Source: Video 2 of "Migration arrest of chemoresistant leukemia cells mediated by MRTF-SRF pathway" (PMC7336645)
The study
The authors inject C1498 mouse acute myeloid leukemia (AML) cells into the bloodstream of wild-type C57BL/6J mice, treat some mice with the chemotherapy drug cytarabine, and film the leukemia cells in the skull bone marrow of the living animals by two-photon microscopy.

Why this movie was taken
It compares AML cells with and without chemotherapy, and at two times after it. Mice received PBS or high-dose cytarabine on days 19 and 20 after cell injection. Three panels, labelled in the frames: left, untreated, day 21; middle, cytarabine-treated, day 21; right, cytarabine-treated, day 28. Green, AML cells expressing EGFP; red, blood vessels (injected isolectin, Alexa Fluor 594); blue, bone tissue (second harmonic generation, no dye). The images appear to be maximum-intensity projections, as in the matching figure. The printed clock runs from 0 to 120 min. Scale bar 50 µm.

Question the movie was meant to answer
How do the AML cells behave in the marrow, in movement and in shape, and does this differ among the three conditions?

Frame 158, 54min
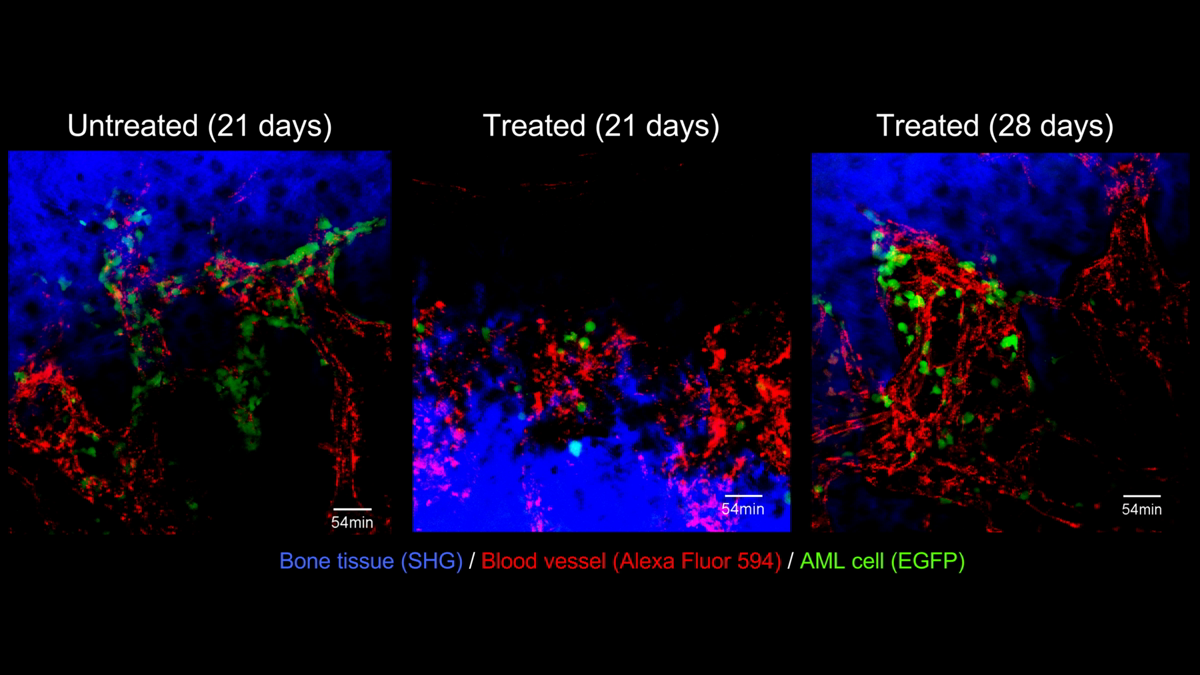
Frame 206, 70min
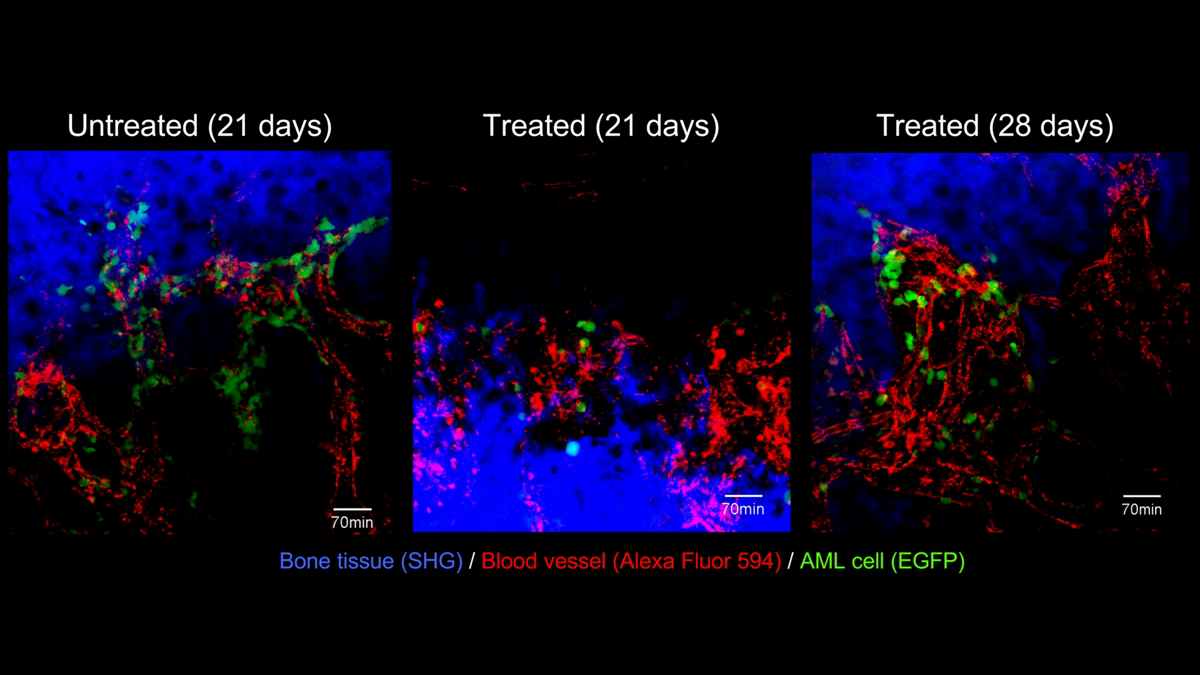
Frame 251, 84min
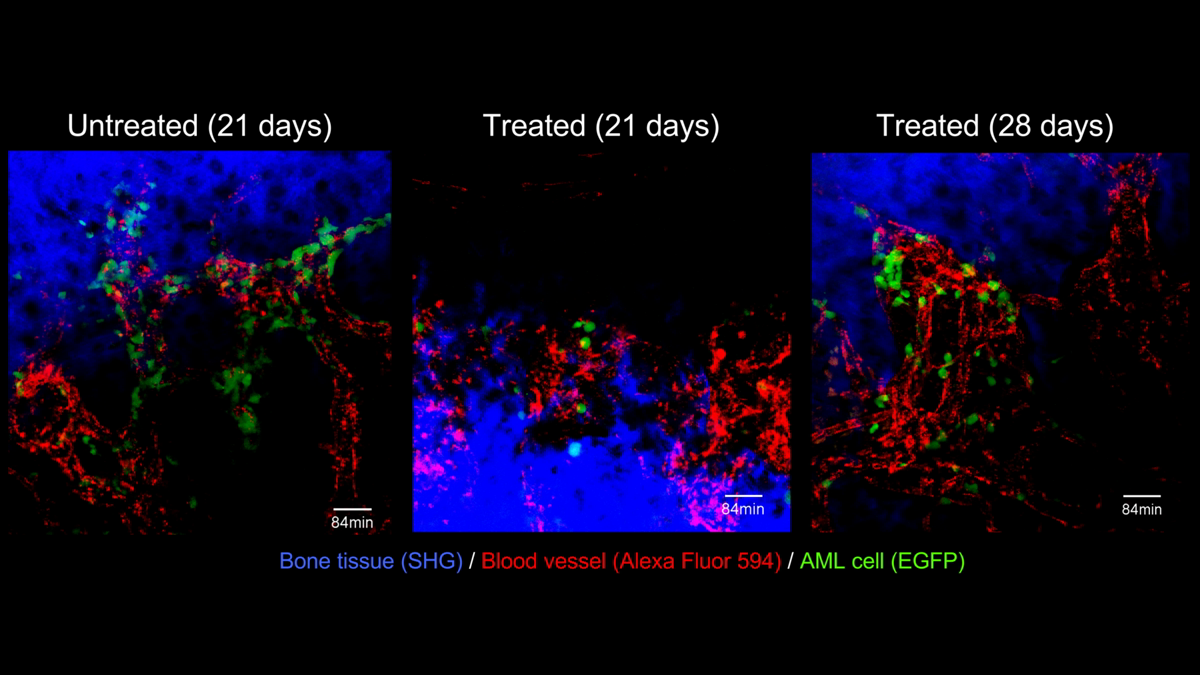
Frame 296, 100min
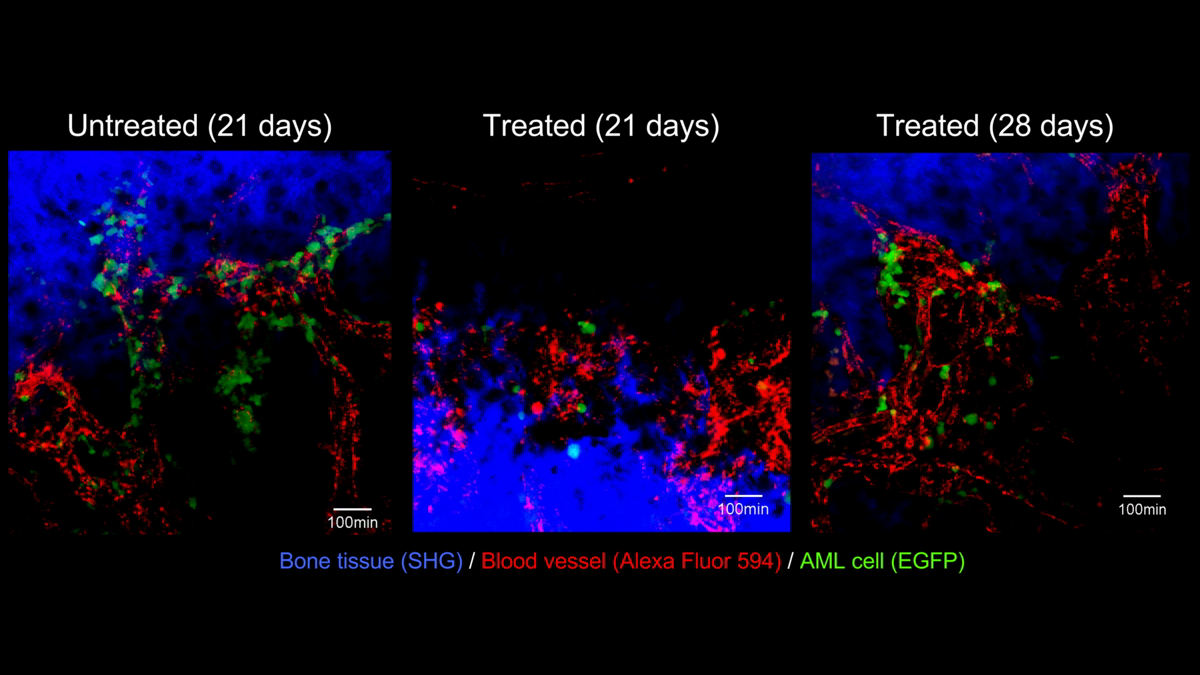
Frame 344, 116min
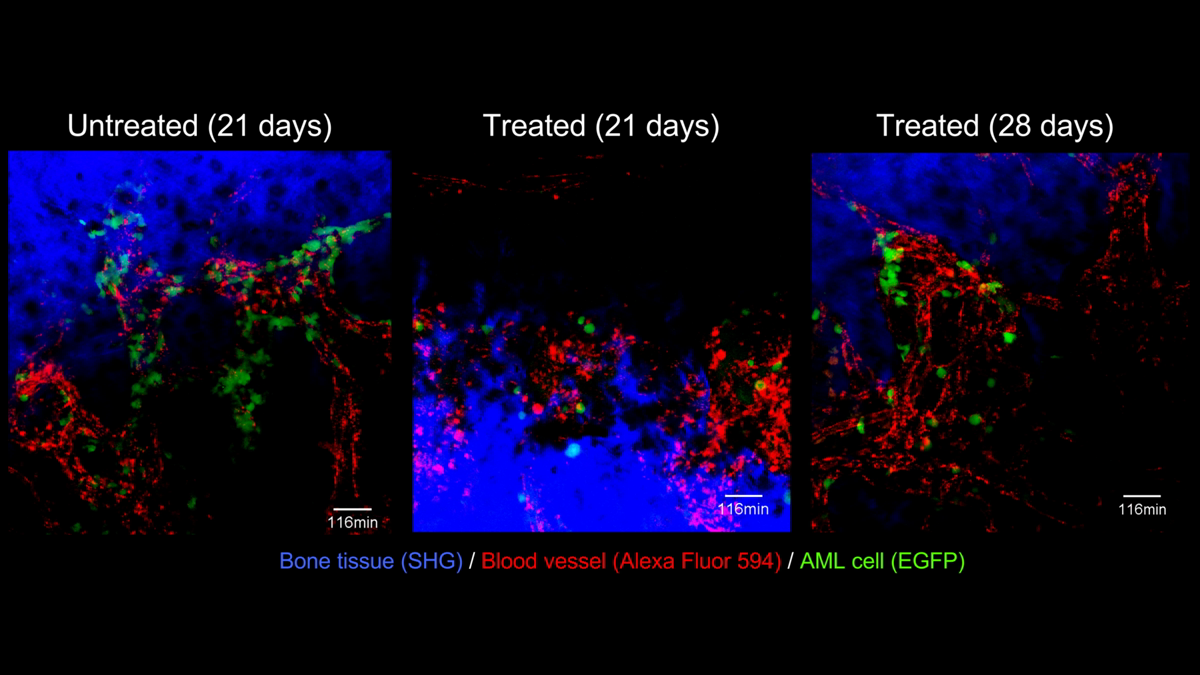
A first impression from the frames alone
An AML cell appears to leave the marrow space and move up a small vascular canal inside bone. From about 42-48 min an EGFP-positive profile overlapping bone signal appears at the marrow edge, beside a dotted isolectin-positive line. It persists, and by 112-120 min a similar profile lies about two cell diameters farther into the bone along the same line. Other work describes narrow vascular channels through skull bone that leukocytes use, so AML cells could use them as exit or seeding routes after chemotherapy. The notes treat movement only within the marrow space. Projection cannot show whether the cell is in the canal or above it.

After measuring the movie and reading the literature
Leukemia cells crawl into narrow skull bone canals
In one living mouse a week after chemotherapy, at least three leukemia cells crept from the marrow edge along two thin vessel-lined lines into the skull bone, but none was seen to come out at the other end, so this looks like ordinary crawling along vessels and not a shown escape route.

What the evidence cannot show comes first. These are projections, so no test here can place a cell inside a bone canal, inside a vessel, or out of the bone. The panel's focus also changes: bone signal halves and the canal's vessel signal rises more than tenfold. Part of the impression of a cell going 'farther along the line' is the line itself coming into view.

What happens. A thin isolectin-dotted line runs from the upper-left corner of the day-28 marrow space into bone. Cell A moves about 28 um along it between 44 and 92 min, near 0.6 um/min; cell B follows near 0.95 um/min and joins it by about 80 min. At 96-98 min the front stretches and splits into two spots. The deeper spot is lost, the signal nearly disappears, and a profile returns at 108-120 min, nearer the marrow than the lost front. The first reader's entry into the line is real; the single cell is not supported. A second line in the same panel carries one more cell into bone. The count is 3 of 3 tracked cells moving into bone, in two lines chosen by eye, in one mouse, with none followed to a far end.

Is the motion real? Sideways drift is under 1 px. As the cells advance, the stretch behind them loses green while its vessel signal grows, which a focus sweep over still cells does not predict. Against this, the vessel pattern used as a fixed control shifted in one of four intervals, and faint green came and went early. I put real motion along a vessel-containing canal or recess at about 80%.

Is it special to chemotherapy? Nothing shows that. In Video 1, a day-10 mouse whose caption mentions no drug, green moves along one bone strand toward the marrow (y 132 to 168) and later away from it (y 161 to 138). These are two passages, possibly of one cell; the first fades from view before reaching the marrow. The untreated day-21 panel is too crowded to judge, and Video 3 showed no clear case.

What is known. The paper says AML cells move along vessels and plots both tracks in Fig. 1D without comment; it does not mention canals. A review describes lymphoblastic leukemia moving outside emissary vessels through compact bone to the meninges. What is left as new is small: a few AML cells seen entering vessel-lined bone lines, live.

Verdict: a modest new case of a known kind. Exit, seeding, cause and drug effect are untested. Optical sections with a fixed landmark, following cells past the far end, would decide.

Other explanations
1. Focus change sweeping over still cells in a sloping canal (about 15%). For: SHG halves, canal red rises more than tenfold, signal vanishes and returns, one red interval shifts -5 px. Against: vacated segment loses green while gaining red; A and B differ in speed and converge; sideways drift under 1 px.
2. Cells in a tapering marrow recess, or above or below bone, overlaid by projection (about 20%, compatible with real motion). For: maximum projections only. Against: SHG trough and isolectin follow the path, though a recess would also give these.
3. Different cells make up the 48 min and 120 min profiles (about 60%). For: B enters at 68-76 min; near-loss at 100-106 min. It removes the single-cell story, not the entry.
4. Exit or seeding route brought on by chemotherapy (about 5%). For: 3 of 3 tracked cells in this panel moved into bone. Against: one mouse, lines picked by eye, no end point, movement also present at day 10.
5. Bone autofluorescence or bleed-through (under 3%). Against: compact, moving, cell-sized profiles over near-background bone.

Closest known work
Nearest for the event: PMC7336645 (source, opened): same movie; tracks plotted in Fig. 1D and movement along vessels stated. New beyond it: naming the tracks as entry along bone lines, the two-cell sequence, and the focus problem. 
Nearest for the mechanism: PMC7256886 (review, opened passages): Yao et al. 2018 proposed that acute LYMPHOBLASTIC leukemia cells migrate on the outer side of emissary vessels through channels in compact bone to the meninges. Same: leukemia moving along vessels in skull bone. Different: ALL, not AML; a meningeal destination, which is not seen here. 
PMC10257142 (Yao 2018): tried, not in the open collection. 
PMC6148759 (Herisson 2018, skull channels and myeloid cells): tried, not readable. 
PMC11775313 (review, opened passages): vessel-containing skull-meninges channels carry immune cells. 
PMC9555619 (opened passages): trans-cortical vessels in temporal bone as a possible leukocyte route; no leukemia in what I read. 
PMC6446728 (opened passages): AML motility before and after chemotherapy; no canal passage returned. 
PMC5766835 (opened passages): AML and endosteal vessels; no canal passage returned.

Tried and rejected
Sideways drift as the cause: rejected (at most 0.8 px). 
Fixed red pattern as drift control: only partly passed; the 90-104 min interval gave -5 px at r 0.65. 
One continuous cell from 48 to 120 min: not supported. 
Cell travel between marrow spaces: dropped, 0 of 5 passages reached a second space. 
Two-way traffic in the day-28 panel: not seen; both directions only in one day-10 strand. 
Untreated day-21 panel: cells shift in a bone-overlapping column but are too crowded to follow, so it neither supports nor refutes. 
Treated day-21 panel: no canal tested. Video 3 +CCG: no clear advance in 7 frames.

